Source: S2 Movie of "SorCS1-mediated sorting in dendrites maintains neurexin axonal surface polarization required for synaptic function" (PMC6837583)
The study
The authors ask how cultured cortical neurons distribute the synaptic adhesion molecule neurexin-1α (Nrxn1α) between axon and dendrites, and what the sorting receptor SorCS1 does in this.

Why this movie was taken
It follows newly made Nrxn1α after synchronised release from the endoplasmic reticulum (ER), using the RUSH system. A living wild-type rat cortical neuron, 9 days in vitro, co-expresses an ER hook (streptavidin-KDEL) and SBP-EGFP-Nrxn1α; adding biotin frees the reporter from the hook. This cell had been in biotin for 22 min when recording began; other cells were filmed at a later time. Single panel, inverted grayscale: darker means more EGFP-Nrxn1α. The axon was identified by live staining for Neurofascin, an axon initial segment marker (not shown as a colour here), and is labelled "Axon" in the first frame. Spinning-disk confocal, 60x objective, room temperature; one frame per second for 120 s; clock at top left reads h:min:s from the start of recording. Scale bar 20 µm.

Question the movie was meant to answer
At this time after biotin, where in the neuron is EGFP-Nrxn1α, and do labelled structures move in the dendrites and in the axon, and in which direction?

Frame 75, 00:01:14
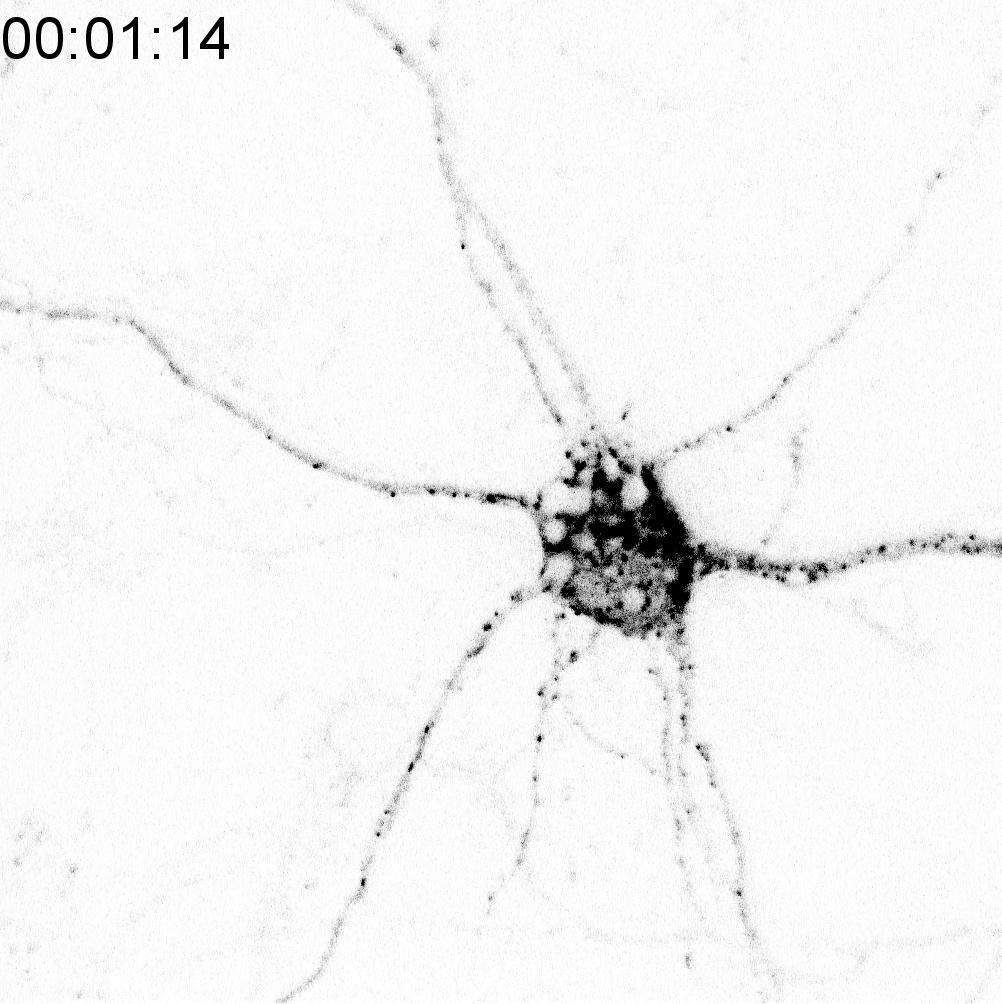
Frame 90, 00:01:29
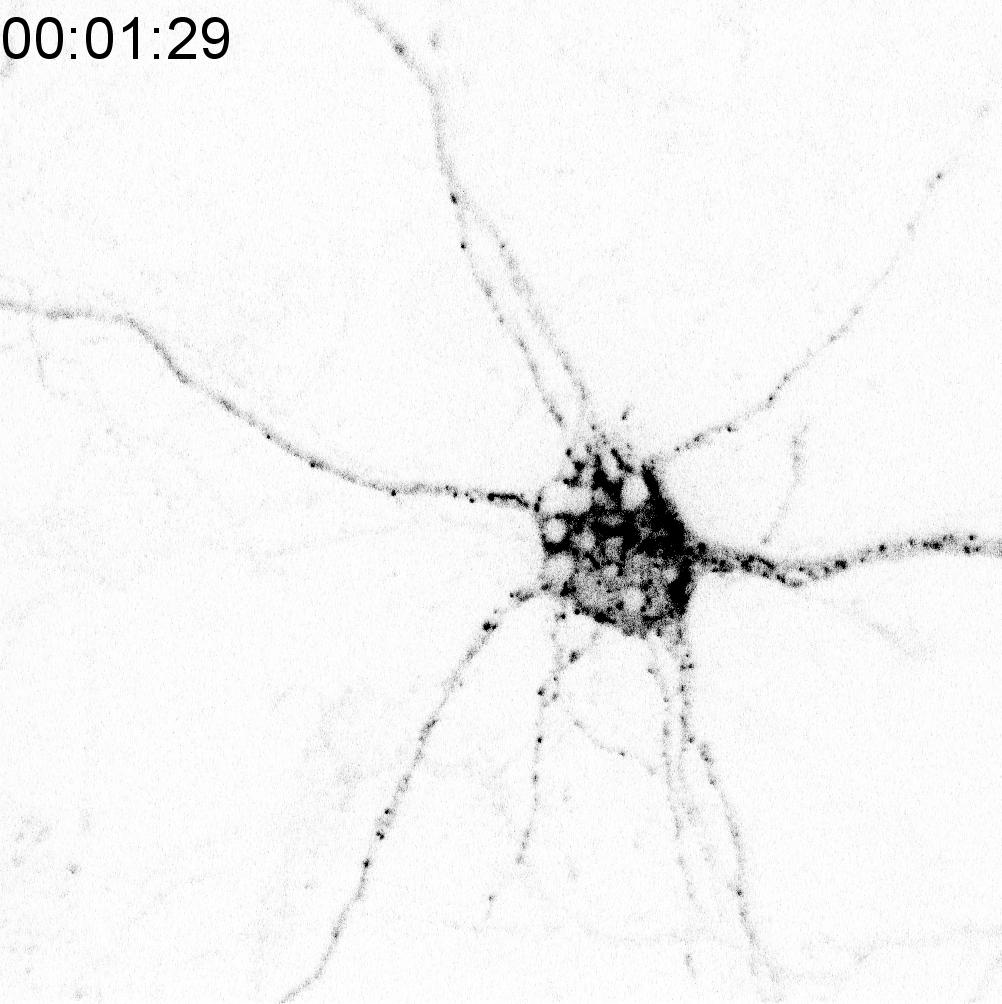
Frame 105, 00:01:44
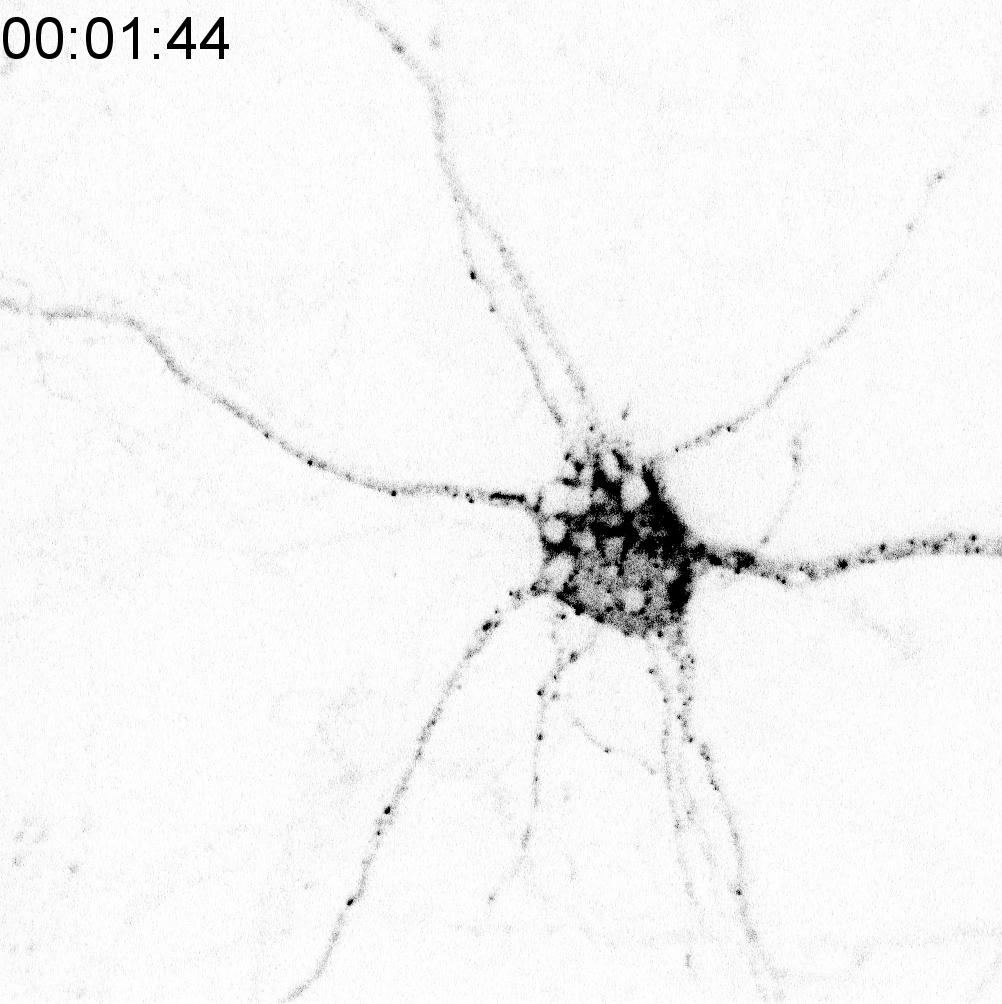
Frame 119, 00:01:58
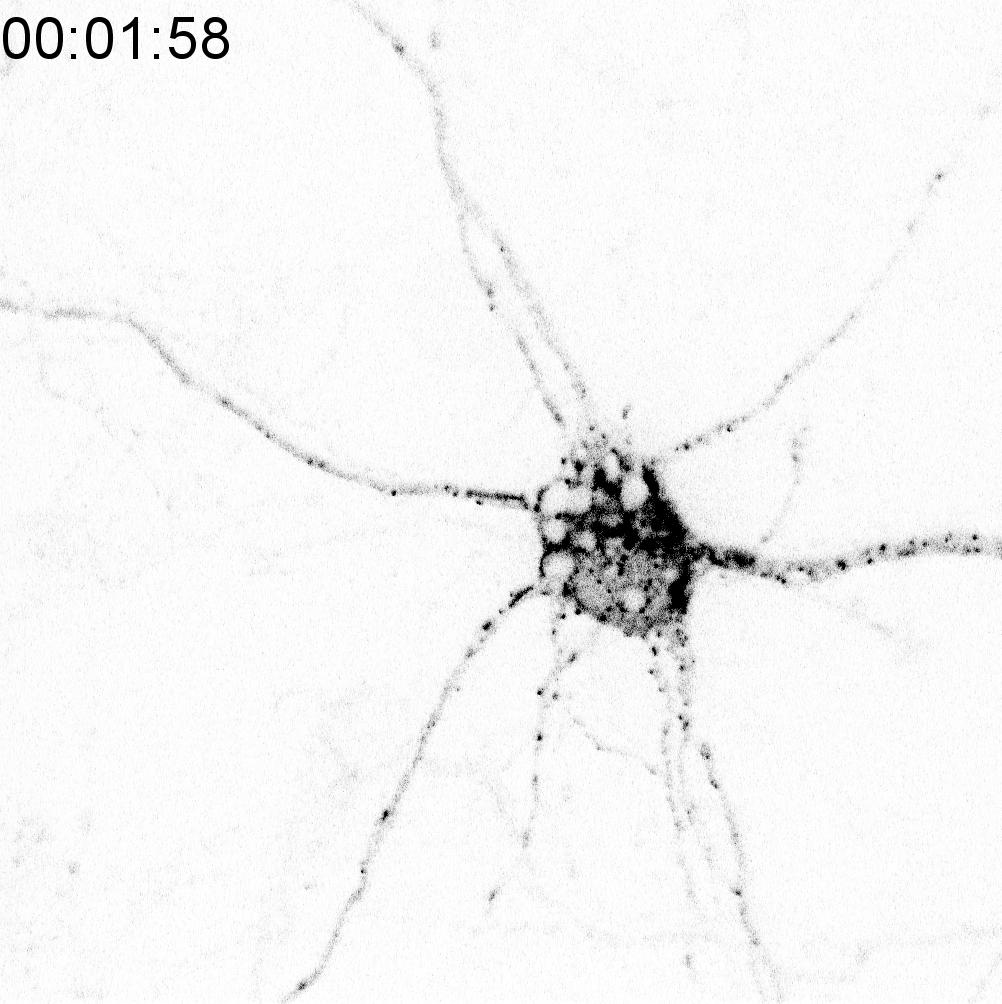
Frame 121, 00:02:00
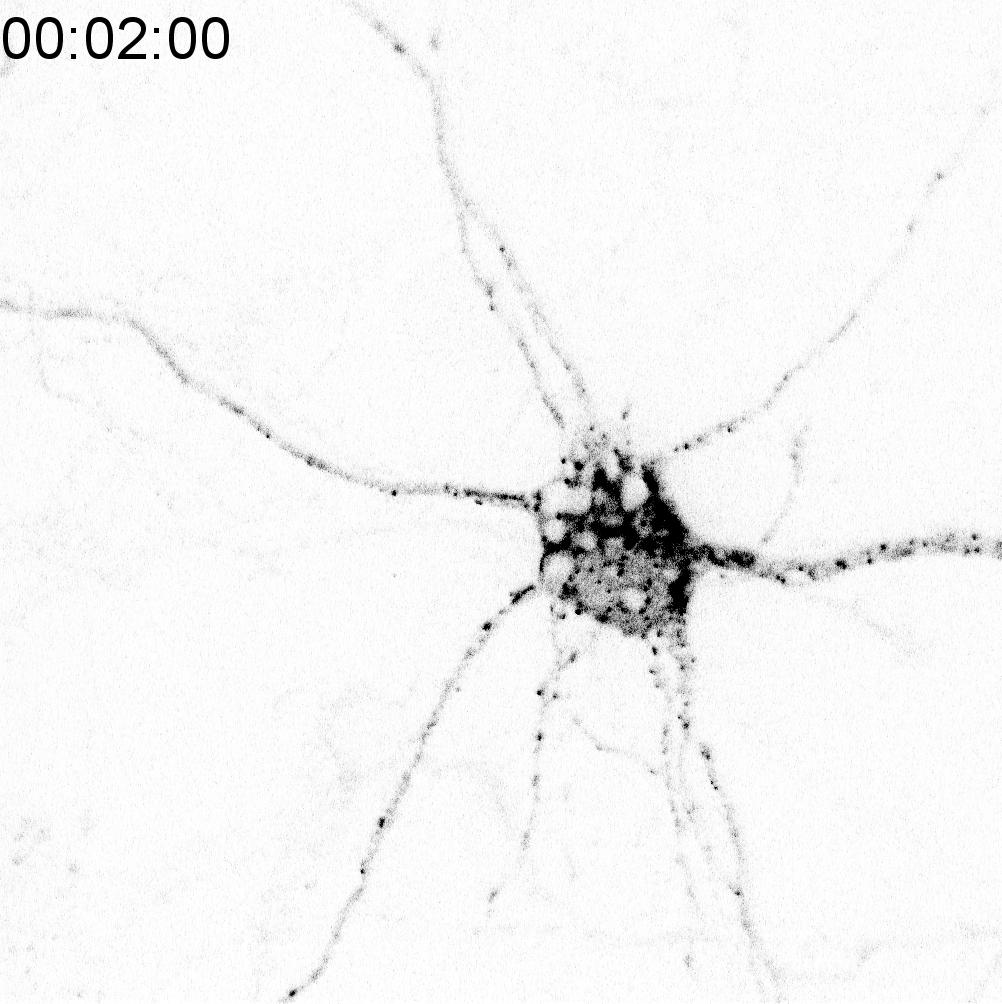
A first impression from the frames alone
A dense, partly ring-like body of neurexin-1α reporter builds up inside the base of the thick dendrite. Seen: early on, this dendrite base holds separate puncta in a paler shaft. From about frames 83-93 the signal there becomes elongated. By frames 97-103 it forms a dense body around a small pale centre, and it persists as a thick dark segment to frame 121, although the rest of the cell is dimming. Bleaching cannot create a local gain. Established knowledge: in polarised pyramidal neurons the Golgi often faces, and can extend into, the principal dendrite. Inference: a cargo-filled Golgi or trans-Golgi element may be extending into the dendrite, or a vacuole with a labelled rim may be entering it. Either is much larger than the single carriers the notes follow, so it could be a bulk route by which released cargo enters one preferred dendrite.

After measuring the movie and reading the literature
Cargo pieces gather at one dendrite's base
In one neuron, separate pieces of newly released neurexin cargo regroup into one dense body at the base of the thickest dendrite; one piece is seen travelling back toward the cell body to join it, but how much came from the cell body side, and which organelle it is, could not be settled.

Twenty-two minutes after biotin, newly made neurexin should be passing from ER to Golgi. The first reader saw a dense, partly ring-like body build up in the base of the thick dendrite and proposed Golgi, or a vacuole, entering from the soma as a bulk outward route. What cannot be tested comes first: there is no organelle marker, no z-stack and no second fast movie at this time, and the event is one, in one of six traced dendrites of one cell.

The body is real. Puncta give way to a rod at f84, a ring-like arrangement at f97-103 and a compact body lasting to f121. Its box gains 16% raw and 27% corrected. Over the same lag earlier in the movie it never changed by more than 12 units in 46 overlapping comparisons, against 49 here. But it was brighter still, in raw signal, at the start, so this is largely a reorganisation.

One source is seen. A long element slides toward the soma, its outer edge going from x 792 at f74 to x 756 at f104, and stops in the body. The shaft outside loses about 24 units, roughly half of the corrected gain. The rest is open. The neck toward the soma loses 16 units, mostly before the body rises; a small outward structure appears at f87-97; and the net regional change runs from -3% to +9% depending on which dendrite is used to correct bleaching. Supply from the soma is therefore not excluded, only not needed as the sole source.

Broad moving elements occur mainly in this dendrite: 34 of 121 frames, against 0-7 in five others and 0 in the axon. It is also the brightest process, which favours detection.

The best reading, an inference, is that pre-Golgi or Golgi-type elements in the proximal dendrite coalesce into a Golgi-like element. In S1, somatic cargo condenses at this stage while the principal-dendrite base empties; without biotin, blobs in S5 stay still for 30 s. A deployed somatic Golgi tubule or an endosome remains possible.

The paper counts vesicles and calls early dendritic movement mainly anterograde; it does not describe this event, and S3 Fig could not be opened. The ingredients are known: Golgi outposts in the major dendrite, tubules that condense there, long-range carriers that fuse with outposts, and somaward dendritic movement after RUSH release. One example with neurexin is what remains. Golgi and ERGIC markers with z-stacks in several cells at 20-25 min would decide it. The scale bar looks wrong, so sizes stay in pixels.

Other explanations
1. Somatic Golgi or TGN tubule extending or sliding into the dendrite, the first reader's main idea, alone or together with the inward element (about 25%). For: the neck loses 10-20 units before the body peaks; a net regional gain of up to 34 units with one reference; an outward structure at f87-97; final continuity with the soma; deployment of this kind is known. Against: the clearest mover goes the other way; with two of five corrected or uncorrected versions the region shows no net gain.
2. Endosomal structure or vacuole with labelled rim (about 15%). For: ring shape, pale vacuoles. Against: the pale centre forms as rods fold round each other and then closes; somatic vacuoles are present before biotin in S5; little time for surface delivery and uptake (inference).
3. Local tilt or z-movement (about 8%). For: single plane. Against: tracked edge, autofocus, steady sharpness in other dendrites, which do not test this spot.
4. Bleaching, drift or display (under 2%): a raw gain cannot come from bleaching; drift is small.

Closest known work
Nearest, opened: PMC4595659 (review). Carriers of GABA-B1 travel far after synchronised ER release before fusing with dendritic Golgi outposts; outposts lie mainly in the first segment of the major dendrite and form from somatic Golgi tubules that are deployed, cut, transported and condensed (Quassollo 2015, cited there, original not opened). Same: place, tubules, condensation, travel before fusion. Differs: other cargo; here one element comes somaward.
PMC9894587 (opened): RUSH; most mobile dendritic synaptotagmin-1 puncta move retrograde, perhaps from dendritic ER to soma. Same: method, direction. Differs: cargo; no assembly described in what I read.
PMC5624785 (opened): released GluA1 and neuroligin-1 enter tubulovesicular dendritic ERGIC, mostly locally; 20 C stall.
PMC7726432 (opened; review): dendritic outposts and ERGIC, two-way movement.
PMC8209480 (opened): Golgi-satellite spots move both ways in proximal dendrites.
PMC9682837 (abstract only): outposts from somatic Golgi tubules.
Left as new: one example with neurexin, of unproven identity.

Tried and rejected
First boxes missed the dendrite; replaced. A bright-area threshold did not separate late from early (f9, f65). The claim in my first version that the budget excludes supply from the soma is withdrawn: it depends on the reference dendrite. First kymographs of other dendrites ran off the shafts; retraced in a check, where those dendrites show single puncta moving both ways. Corrected signal outside x757 falls over the movie, but the far-shaft change in this interval is -22.8 to +9.9 by reference, so it is not used as proof of drainage. S1's bright body at the dendrite base was considered as a repeat and rejected: it is there before biotin and disperses afterwards. Speeds in um/s not given because the scale bar is doubtful.

